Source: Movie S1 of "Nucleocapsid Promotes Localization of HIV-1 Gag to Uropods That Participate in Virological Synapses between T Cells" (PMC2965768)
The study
The authors express fluorescently tagged Gag, the main structural protein of HIV-1, in human T cells and examine where it is found in cells with a front-rear shape. Such cells have a leading edge at the front and a protrusion called a uropod at the rear.

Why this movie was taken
It is the live-imaging part of the basic description of Gag distribution, following fixed-cell staining. Primary human T cells were infected with VSV-G-pseudotyped HIV-1 encoding Gag-YFP and imaged live about two days later. Green is Gag-YFP; red is PSGL-1, a cell-surface protein used as a uropod marker, labelled with antibody carrying AlexaFluor-594; yellow is where green and red overlap. The colours are overlaid on what appears to be a transmitted-light image. Single panel, widefield microscope, one image every 30 s for about 30 min (60 frames). No drug treatment is mentioned. No clock or scale bar is printed.

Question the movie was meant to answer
Where in the cell are Gag-YFP and PSGL-1, and does their distribution change or stay the same over time?

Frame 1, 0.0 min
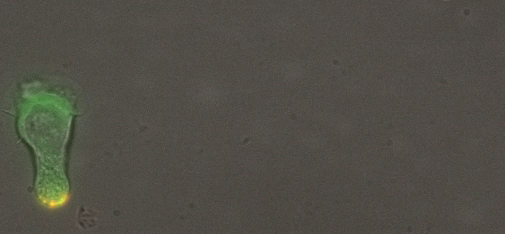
This is a single infected primary human T cell, polarized for crawling. In migrating T cells generally, actin polymerization pushes a ruffling leading edge forward, while RhoA-driven myosin contraction and ERM-linked membrane proteins such as PSGL-1 maintain the uropod behind. The virus has made this cell produce Gag-YFP. Gag is synthesized in the cytosol, binds the inner plasma membrane through its myristoylated matrix domain and PI(4,5)P2, and multimerizes there into budding particles. The uropod also makes contacts with other cells, so Gag gathered there would be well placed for transmission. The movie asks whether Gag keeps a fixed place in that polarity while the living cell moves.

The cell is already strongly polarized: a broad, ruffled front, a rounded body that probably holds the nucleus, and a long, granular rear stalk. PSGL-1 is confined to a cap at the uropod tip, and Gag-YFP overlaps it there in bright patches, consistent with membrane-bound, multimerized Gag. Gag-YFP also fills the cytoplasm and forms a smoother, hazy band behind the leading edge; this is probably cytosolic Gag displaced around the nucleus, although widefield blur from a thick region could add to it. One frame cannot show whether the rear cap is stable.

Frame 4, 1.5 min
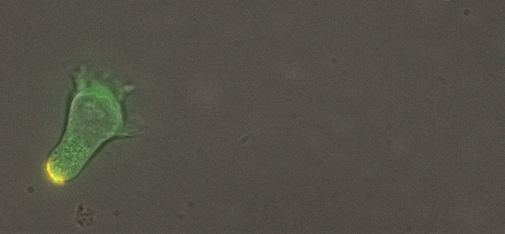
The T cell steers by swinging its front around while its rear identity stays intact. At 0.5 min the leading edge sends out ruffles on both flanks. By 1.0 min protrusion favours one shoulder, and in the next 30 s the cell body swings toward that side while the uropod is drawn forward, giving the cell a new oblique axis. Probably, competing actin-rich protrusions are resolved in favour of one side, and myosin contraction pulls the rear after it.

PSGL-1 and Gag-YFP stay together at the uropod tip throughout, so the Gag cap travels with the polarity axis. The cap changes from separate patches to a smoother crescent. Patches may be merging laterally, but the tip's changed tilt or focus could look the same. The hazier Gag-YFP at the front follows the reshaping leading edge without forming a comparable bright cap, which supports its being largely cytosolic.

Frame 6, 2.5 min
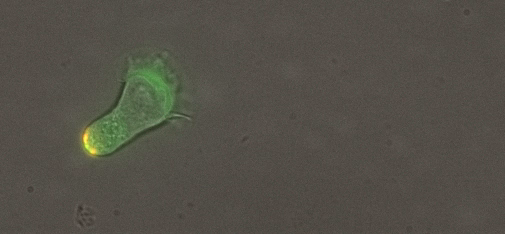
The T cell has turned its reorientation into forward crawling: over this minute the front advances and the uropod follows, covering roughly a third to half of a cell length. Ruffles persist at the front while slender processes project from its leading flank, so protrusion remains exploratory. Rear advance without obvious stretching suggests that actin-driven protrusion and myosin contraction with rear detachment are well coupled.

The Gag cap stays at the uropod tip with PSGL-1. It resolves again into patches, with PSGL-1 relatively stronger in two spots and Gag-YFP stronger between them. This weakens the idea of lasting patch merging and suggests that the two share a domain without matching exactly, although tilt could contribute.

Gag-YFP is dim over the rounded body but present at the front and in the granular, probably organelle-rich stalk. That fits nuclear exclusion of cytosolic Gag, with the front band occupying cytoplasm ahead of the nucleus.

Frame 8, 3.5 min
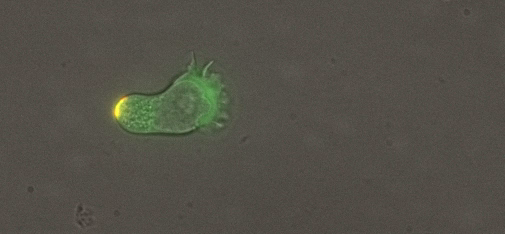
The T cell moves and steers in two steps: in the first half minute the whole cell advances, with the uropod following the front, and in the second the uropod gains little ground while the front and body pivot further toward the flank favoured earlier. The slender process on that flank is gone by 3.0 min, and by 3.5 min two stiff-looking processes stand on the opposite shoulder, where the front formerly pointed. They are probably filopodia or folds left as the lamellipodium withdraws from that side.

Gag-YFP and PSGL-1 remain together at the uropod, and their patches tighten into a compact, strongly overlapping cap on one shoulder of the tip, with PSGL-1 extending slightly beyond Gag along the edge. Lateral clustering in the membrane could do this, but so could the stalk rolling to show the cap edge-on. The front band of Gag-YFP re-forms around the new leading side, as expected of mobile cytoplasm, while the body stays dim.

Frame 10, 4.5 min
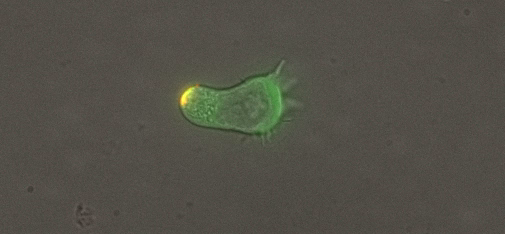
The T cell is now crawling faster and more steadily, moving its rear more than half a cell length in one minute. The uropod advances about equally in each half minute and slightly outpaces the front, so the cell becomes a little shorter. This suggests that myosin contraction and rear release are keeping up with protrusion rather than lagging as before.

By 4.0 min, the shoulder facing the old direction is drawn into a pointed corner. By 4.5 min it has rounded back, leaving one stiff process, which supports a withdrawing lamellipodium. New slender, partly out-of-focus processes reach ahead, probably lifted off the substrate. The Gag-YFP band thins, then re-forms as a narrow arc along the front, probably because the nucleus-filled body leaves little cytoplasm ahead of it.

Gag-YFP and PSGL-1 stay capped on the same shoulder of the uropod tip despite this faster movement. Their patches spread and then form a crescent again, with PSGL-1 once more extending beyond Gag at its edge.

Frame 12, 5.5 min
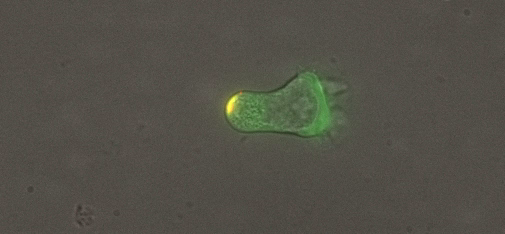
The T cell keeps crawling persistently, its whole body covering nearly half a cell length. The front gains slightly more than the uropod in the first half minute, then both move faster at about the same rate, so protrusion leads briefly and rear contraction then keeps pace. The remaining stiff process sweeps back from the shoulder at 5.0 min and is gone by 5.5 min, when the front widens and blurred veils extend ahead, probably lamellipodial folds lifted off the substrate. The cytoplasmic Gag-YFP band thickens and then redistributes along this wider front.

Gag-YFP and PSGL-1 remain a crescent on the same uropod shoulder, leaving the opposite side of the tip nearly bare. A small PSGL-1-rich spot persists at the cap's forward end, supporting a real local mismatch. The PSGL-1 fringe stands clear of the cap's outer edge at 5.0 min and has nearly gone by 5.5 min, although the rear is then moving twice as fast. Movement between colour exposures would not shrink it, so tilt or focus is a likelier cause.

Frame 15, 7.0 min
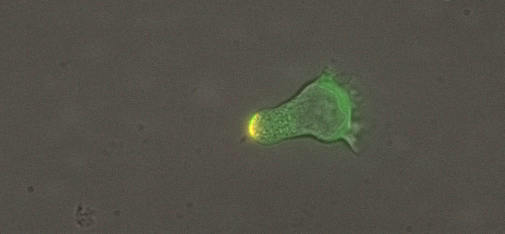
The T cell slows and turns again, with protrusion and rear retraction briefly out of step. Front and uropod advance together until 6.0 min. The uropod then stalls while the front draws into a point and the cell lengthens. By 7.0 min the rear has jumped forward and swung sideways as the front broadened toward the opposite flank, tilting the axis. Rear adhesion probably held until myosin contraction released it. On the shoulder the cell is turning from, a process lengthens from 6.0 min and has a broad, tapered base by 7.0 min, probably membrane drawn out as the lamellipodium withdraws.

Gag-YFP and PSGL-1 stay capped together through stall and release. The cap now sits more centrally on the tip, so its earlier one-sidedness was not fixed; spreading or stalk rolling could explain this. PSGL-1 fringes the cap's outer edge even as the rear slows and stalls, but its inner side after the jump. A fringe present without movement points to tilt, focus or a real partial mismatch rather than to movement between colour exposures. Cytoplasmic Gag-YFP thickens behind the pointed front, then spreads along the broader edge.

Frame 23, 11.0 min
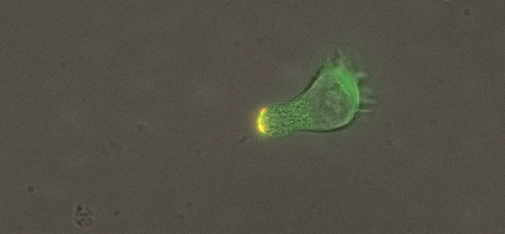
The T cell has almost stopped translocating while its front keeps exploring: over four minutes the uropod shifts only about a tenth of a cell length. The front first stretches forward and narrows, lengthening the cell until about 8.5 min. It then pulls back without the rear following, so this extension probably failed to gain lasting adhesion. From 9.0 min protrusion concentrates on the flank the cell was turning toward, while the opposite shoulder loses its process and becomes smooth and rounded. Cytoplasmic Gag-YFP pools under the narrowed front, then spreads as a wedge beneath the active flank, ahead of the dim, probably nuclear region.

Gag-YFP and PSGL-1 stay capped at the nearly stationary uropod, so keeping the cap does not require net forward movement. The cap thins to an edge crescent, perhaps through tilt or focus. PSGL-1 is relatively stronger toward its ends and Gag between them, as at 2.5 min; with so little movement, exposure timing explains this less well, favouring a real partial mismatch.

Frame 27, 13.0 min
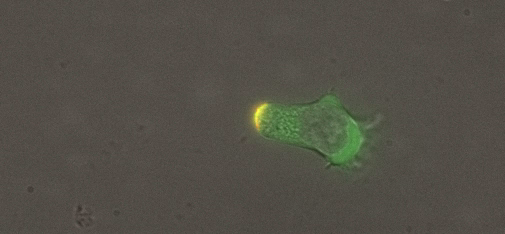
The T cell reverses its steering without crawling away: within two minutes its protrusive front passes from one flank to the other while the uropod stays nearly in place. The old flank first narrows to a peak with short processes, then flattens by 12.0 min. Ruffles occupy both shoulders at 12.5 min, including the one that had been smooth, and by 13.0 min the new side dominates, leaving only a small knob on the old one. Such a handover probably reflects competition between actin-rich protrusions, with the new one winning as the old loses support.

Cytoplasmic Gag-YFP spreads from a wedge into an even arc, then pools behind the new front, as expected of a mobile pool flowing around the probable nucleus.

Gag-YFP and PSGL-1 stay together at the uropod, so their cap does not follow the switching front. It now sits toward the tip's shoulder opposite the new protrusion, consistent with the stalk pivoting with the body. PSGL-1 remains relatively stronger at the cap's ends, further supporting a partial mismatch.

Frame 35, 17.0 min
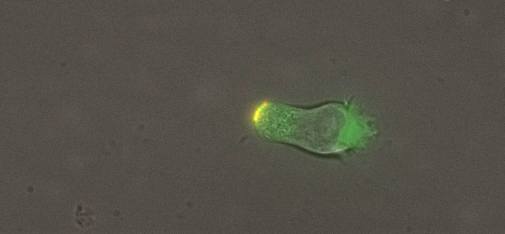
The T cell keeps its rear anchored while its front repeatedly changes direction, so steering remains uncoupled from crawling. The old flank's knob is gone by 13.5 min, and the winning flank draws into a point by 14.5 min, but that side retracts to leave a stiff process at 15.5 min. By 16.5 min ruffles have built up on the opposite flank, and by 17.0 min a compact protrusion points straight ahead. Probably no protrusion gains enough traction to pull the rear free, although a firmly adherent uropod would look the same. Cytoplasmic Gag-YFP follows each new front and ends as a wedge ahead of the dim, probably nuclear region.

Gag-YFP and PSGL-1 stay capped at the unmoving uropod. The cap remains on the same shoulder even when protrusion moves to that side, which weakens my suggestion that its offset reflects the stalk pivoting with the body. PSGL-1 is still relatively stronger at one or other end of the cap.

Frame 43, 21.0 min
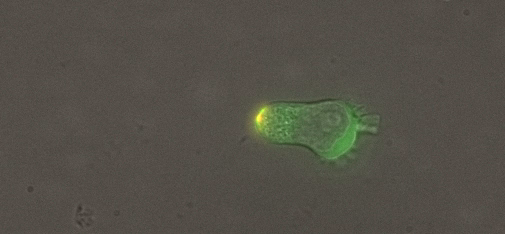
The T cell keeps testing new directions from a fixed rear. The front first pushes straight ahead, lengthening the cell until 18.0 min, spreads toward the flank on the cap's side by 18.5 min, then widens across the whole width with processes at both corners. A ruffle stands out on the cap's side at 20.0 min, but by 20.5 min a veil folds out on the opposite flank, and half a minute later that flank is a smooth, rounded lobe, leaving a flat process pointing along the old axis. Cytoplasmic Gag-YFP shifts from an even arc into this lobe. The fast filling and smooth rim suggest that contraction-driven cytoplasmic flow may add to actin-driven protrusion, though a lamella rolling into focus could look similar.

A round, nucleolus-like body sharpens within the dim region, and Gag-YFP stops sharply at that region's front border, strengthening the case for nuclear exclusion.

Gag-YFP and PSGL-1 hold the same uropod shoulder through these switches. From 17.5 min the bright part of the PSGL-1 cap contracts to a shorter patch, so PSGL-1 is no longer relatively stronger at the ends. Gag's bright area barely changes, and the total PSGL-1 signal around the tip stays steady, so tilt, focus or local clustering is likelier than loss. At 21.0 min the cap looks more diffuse, with a PSGL-1-rich spot, but one frame does not show dispersal.

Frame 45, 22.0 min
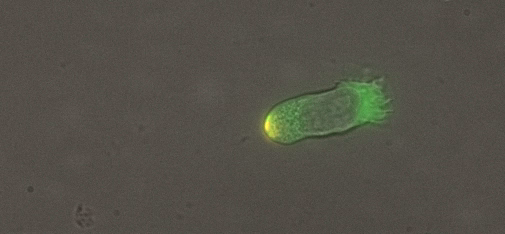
The T cell abandons its rounded lobe, builds a new front on the opposite flank, on the cap's side, and frees its rear. By 21.5 min the lobe has flattened, ruffles fill the new corner, and the uropod has slipped forward about a tenth of a cell length. By 22.0 min the new side dominates. The body swings into a straight, narrower oblique column, the front moving one way and the uropod the other, without further rear advance. Probably rear adhesion loosened enough for contraction to slide and then pivot the stalk, so the anchorage was reversible.

Cytoplasmic Gag-YFP drains from the lobe, bridges both corners as a band, then pools behind the new ruffles. The dim, probably nuclear region lengthens with the body, perhaps squeezed by the narrowing cortex.

Gag-YFP and PSGL-1 remain capped together through this movement, again bright and compact, arguing against dispersal at 21.0 min. The cap sits more centrally on the tip; stalk rolling or sliding within the membrane could do this.

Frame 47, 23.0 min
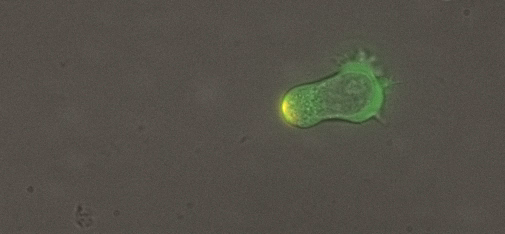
The T cell now completes the rear release that began at 21.5 min. The uropod barely moves until 22.5 min, then jumps forward and sideways by about a sixth of a cell length, following the turn. The main front gains no ground, so the cell shortens and widens into a pear shape. Probably myosin contraction retracted the rear once its adhesion gave way, while the front held or withdrew.

Protrusion first spreads across the whole front, then shifts further onto the turning flank as a compact ruffled lobe. The former leading edge becomes a smooth rim with a few stiff processes. Cytoplasmic Gag-YFP thins from a wedge to a rim around the dim, probably nuclear region and thickens behind the new lobe. This region rounds up as the body widens, fitting the earlier idea that it had been squeezed.

Gag-YFP and PSGL-1 ride the jump together as a crescent on the uropod tip. PSGL-1 looks slightly stronger on the cap's inner side afterward, a shift too small to interpret, and the two remain one cap.

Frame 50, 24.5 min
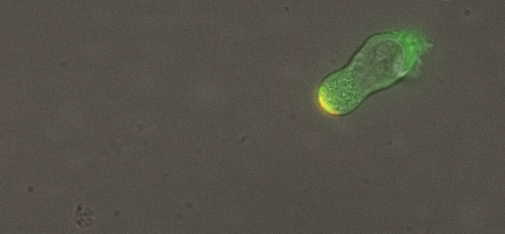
The T cell settles a contest between two fronts and returns to crawling along the newly favoured axis. At 23.5 min its front forks: the new lobe pushes out with ruffles, the old flank is drawn into a pointed corner, and the edge between them caves in. By 24.0 min the corner has withdrawn and the lobe has broadened; half a minute later protrusion is concentrated straight ahead. Probably the dominant actin-rich front wins while contraction pulls in the loser. The uropod advances about a tenth of a cell length by 23.5 min, nearly pauses until 24.0 min, then advances about a fifth, so the main rear release follows that resolution, leaving a waist behind the dim, probably nuclear region.

Cytoplasmic Gag-YFP fills both prongs, then pools behind the surviving front, as a mobile pool would.

Gag-YFP and PSGL-1 stay capped together, spreading into a wider crescent around the uropod tip by 24.5 min. A separate PSGL-1 spot keeps its place at the same end of the cap through slow and fast rear movement, favouring a real partial mismatch, although it is dimmer and no longer PSGL-1-rich at 24.0 min.

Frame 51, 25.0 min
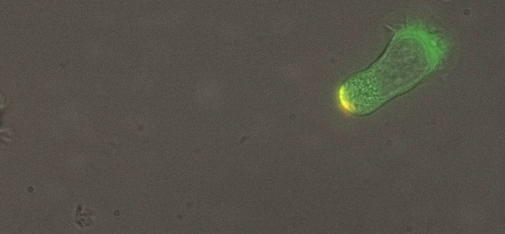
The T cell keeps crawling in the direction it chose, with protrusion and rear retraction now coupled. The uropod advances about a sixth of a cell length, nearly as fast as in the previous half minute, while the front gains slightly less along the old axis but broadens toward its other flank. Ruffles and short processes line this wider front, and one stiff process stands on the newly spreading shoulder. The waist becomes shallower as the rear closes on the dim, probably nuclear region, as expected if myosin contraction is bringing the stalk up behind the nucleus. Cytoplasmic Gag-YFP spreads from its one-sided pool into a broad arc ahead of that region.

Gag-YFP and PSGL-1 ride forward together, and their cap tightens into a brighter crescent on one side of the uropod tip; stalk rolling or lateral clustering could do this. PSGL-1 remains relatively stronger at the same end.

A second cell's edge has entered the field far behind, too distant for contact.

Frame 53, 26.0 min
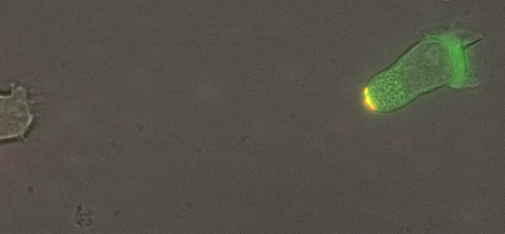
The T cell keeps crawling while steering toward its newly spreading flank. Its uropod advances about a tenth of a cell length in each half minute, slightly faster in the second, so rear contraction keeps pace as the axis swings round. Cytoplasmic Gag-YFP pools on that flank by 25.5 min, then spreads into a band ahead of the dim, probably nuclear region. By 26.0 min a thin veil extends beyond this band with a stiff fold at one corner. The veil is probably a lamellipodium, its Gag-YFP faint because it is thin and actin-filled, which again argues against a membrane-bound Gag cap at the front.

Gag-YFP and PSGL-1 stay together on the uropod, separating into two patches and then tightening into a short crescent. PSGL-1 is now stronger at both ends, as at 11.0 min, although tilt could contribute to its outer fringe.

The second cell crawls farther into the field with a spiky front and no obvious Gag-YFP, so it is probably uninfected or expressing little. It remains too distant for contact.

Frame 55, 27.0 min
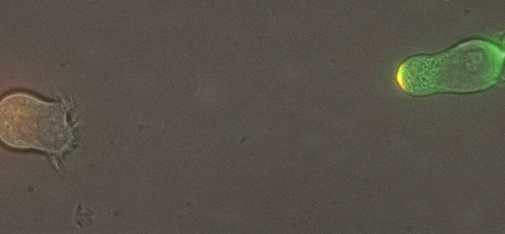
The T cell straightens out of its turn by swinging its rear in behind the new front. The uropod advances about a sixth of a cell length in each half minute, first obliquely, with a clear sideways swing, and then more directly forward, so rear contraction now follows the redirected axis. By 26.5 min cytoplasmic Gag-YFP has filled a ragged, spiky front where the faint veil stood, as expected if that veil thickened and admitted cytoplasm. By 27.0 min the leading edge has left the field, so its protrusion can no longer be followed. A waist re-forms behind the dim, probably nuclear region, where nucleolus-like bodies are clear.

Gag-YFP and PSGL-1 remain together, as two patches and then a smoother, more central crescent. PSGL-1's fringe moves from the cap's inner to its outer side while rear speed stays the same, so tilt or focus is a likelier cause than movement between colour exposures.

The second cell advances at similar speed, still distant. PSGL-1 haze strengthens toward its rear without obvious Gag-YFP, hinting that PSGL-1 polarity does not require much Gag, although its uropod tip is not visible.

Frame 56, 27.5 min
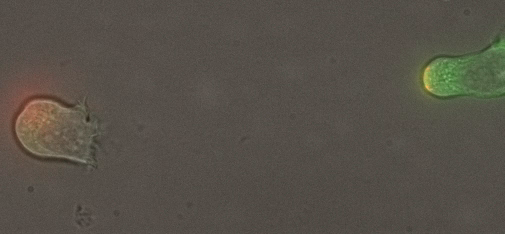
The infected T cell keeps crawling on its straightened axis. Its uropod advances about a fifth of a cell length, slightly faster than before, with the dim, probably nuclear region moving forward ahead of it. Myosin contraction and rear release therefore seem to be keeping pace with a front that is now out of view.

Gag-YFP and PSGL-1 remain together at the uropod, but their compact crescent becomes a fainter band across the tip, with small PSGL-1-rich spots at both ends. Because both signals weaken together amid a diffuse glow, tilt or focus is more likely than Gag loss. The repeated end spots again favour a partial mismatch.

The second cell's rounded rear is now in the field behind a ragged, spiky front. PSGL-1 haze concentrates at one rear shoulder and spills beyond the outline, probably from a uropod lifted out of focus. With no obvious Gag-YFP, this strengthens the hint that PSGL-1 polarity does not require much Gag.

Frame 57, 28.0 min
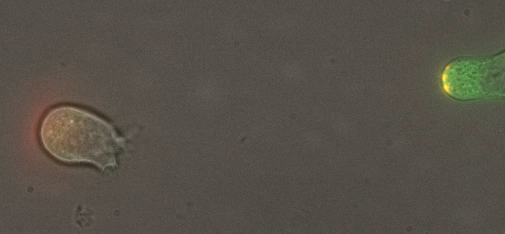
Both T cells keep crawling with their rear poles intact. The infected cell's uropod advances about a sixth of a cell length, slightly less than before, while its dim, probably nuclear region moves partly out of the field. Gag-YFP and PSGL-1 brighten together there into a compact, patchy crescent, supporting tilt or focus rather than Gag loss as the cause of the fainter band at 27.5 min. PSGL-1 remains relatively stronger at one end, again fitting a partial mismatch.

The second cell advances somewhat faster and turns. Its broad, spiky front narrows into a tapered one with two short prongs, probably as contraction draws in one flank while protrusion persists on the other. Its PSGL-1 haze moves from one rear shoulder to directly behind the body, roughly opposite the redirected front, as expected if an out-of-focus uropod swings into line with the new axis. It still has no obvious Gag-YFP, so its PSGL-1 polarity probably needs little or no Gag.

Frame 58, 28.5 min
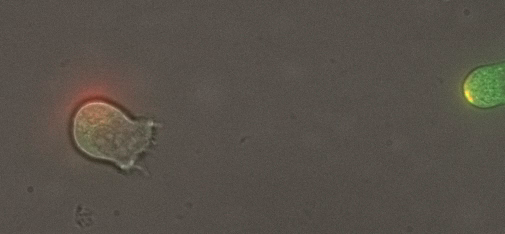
The uninfected-looking second T cell speeds up while its front re-spreads: its rear advances about a third of a cell length, more than its front, so the body shortens slightly. The two prongs give way to a broad, spiky front with stiff processes at both corners and a neck behind, as expected if renewed actin-driven protrusion is coupled to strong rear contraction.

Its PSGL-1 haze strengthens and swings to one rear flank although the cell axis changes little, which weakens my suggestion that the uropod was aligning with that axis. More likely, a lifted, out-of-focus uropod is swinging freely. Faint YFP-channel signal on the opposite rear side could be low Gag or autofluorescence, so I cannot call this cell Gag-free.

The infected cell's uropod again advances about a sixth of a cell length. Gag-YFP and PSGL-1 stay together, but their cap shortens onto one shoulder; stalk rolling or lateral clustering could do this.

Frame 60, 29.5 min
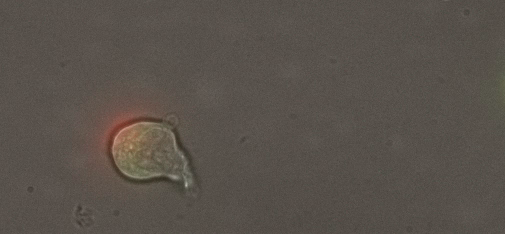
The second T cell turns by resolving a forked front, the same kind of contest the infected cell showed at 23.5-24.5 min. By 29.0 min its leading edge has caved in between two pointed, spiky corners. Half a minute later one corner has withdrawn to a small round bleb or membrane fold, while the other has become a narrow, ruffled protrusion. The rear advances faster in this second half minute and swings in behind the winner, probably as contraction pulls in the losing side.

Its PSGL-1 haze ends at the rear shoulder roughly opposite the new front, reviving the idea that its lifted uropod follows the axis, with some lag. Its YFP-channel signal stays faint and diffuse, without a visible cap.

The infected cell's uropod leaves the field at roughly its earlier speed. Gag-YFP and PSGL-1 are still capped together on one shoulder when last seen at 29.0 min, so their shared rear location has persisted through crawling, stalling and turning.

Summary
This infected primary T cell crawls by coupling a changeable, probably actin-driven front to a lasting uropod, which myosin contraction probably pulls forward. It turned and crawled until about 6 min, stalled briefly, and its rear jumped forward by 7.0 min. From then until 21 min the uropod stayed almost in place, shifting only about a tenth of a cell length, while protrusion switched between flanks. The rear slipped at 21.5 min, jumped at 23.0 min, and followed a resolved two-front contest at 24.5 min. Crawling then continued until the cell left the field around 29 min.

Gag-YFP formed two pools. One was a bright uropod cap with PSGL-1, consistent with membrane-bound, multimerized Gag. The other was diffuse, probably cytosolic: it flowed behind each new front, spared the probable nucleus and extended into the granular stalk. The cap changed between patches and crescents but kept its rear location. A second T cell, with little YFP-channel signal and blurred PSGL-1 toward its rear, entered at 25.0 min.

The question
Gag-YFP is concentrated with PSGL-1 at the uropod tip, with a dimmer pool in the cytoplasm. Over 90% of the measured PSGL-1 signal stays in the rear third, and the Gag cap is about twice as bright as the brightest part of the front. The rear cap's cellular location stays the same while its shape and the front pool change. For this cell the answer is clear: the cap is present at 0.0 min, during crawling (5.5 min), with the rear anchored (21.0 min) and after renewed crawling (26.0 min), until last seen at 29.0 min. The answer is partial beyond that. One infected cell cannot establish generality, and widefield overlap cannot prove membrane binding, multimerization or molecular association. Antibody crosslinking can itself cap surface proteins (PMC3399408), but in the study's antibody-free Movie S4 Gag puncta still gather into a rear cap. Here the cap already exists at the start, so its formation and the exchange of molecules within it remain unseen.

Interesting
1. PSGL-1 is at times stronger at the cap's ends, with Gag between (2.5, 11.0-14.0 intermittently, 26.0-27.5 min), but not from 17.5 to 23.0 min. They may occupy neighbouring microdomains within one uropod domain. Low to moderate confidence: the colour offset does not follow the cell's movement, so exposure timing is unlikely, but tilt, focus and clipped display brightness remain. Simultaneous two-colour TIRF or super-resolution imaging, with a second uropod marker, would test this.

2. Diffuse Gag repeatedly fills cytoplasm behind the front without building a comparable cap. Local supply alone may therefore not be enough for accumulation. Other work reports that uropod accumulation needs higher-order multimerization driven by Gag's nucleocapsid domain, and proposes that rearward actin flow carries the multimers (PMC3399408). Moderate confidence, as thickness affects brightness. A cytosolic reporter, multimerization-defective Gag and photobleaching of both pools in crawling cells would test this.

3. The front switched direction for about 14 minutes while the rear hardly moved, yet the cap persisted. Rear identity may be maintained independently of translocation and front choice. I am confident of the behaviour but not the cause. Elsewhere, a myosin light chain kinase inhibitor dispersed Gag over the cell surface (PMC3399408). Imaging adhesion and myosin activity, then inhibiting myosin II acutely during such a pause, would show whether adhesion holds the rear and contraction maintains the cap.

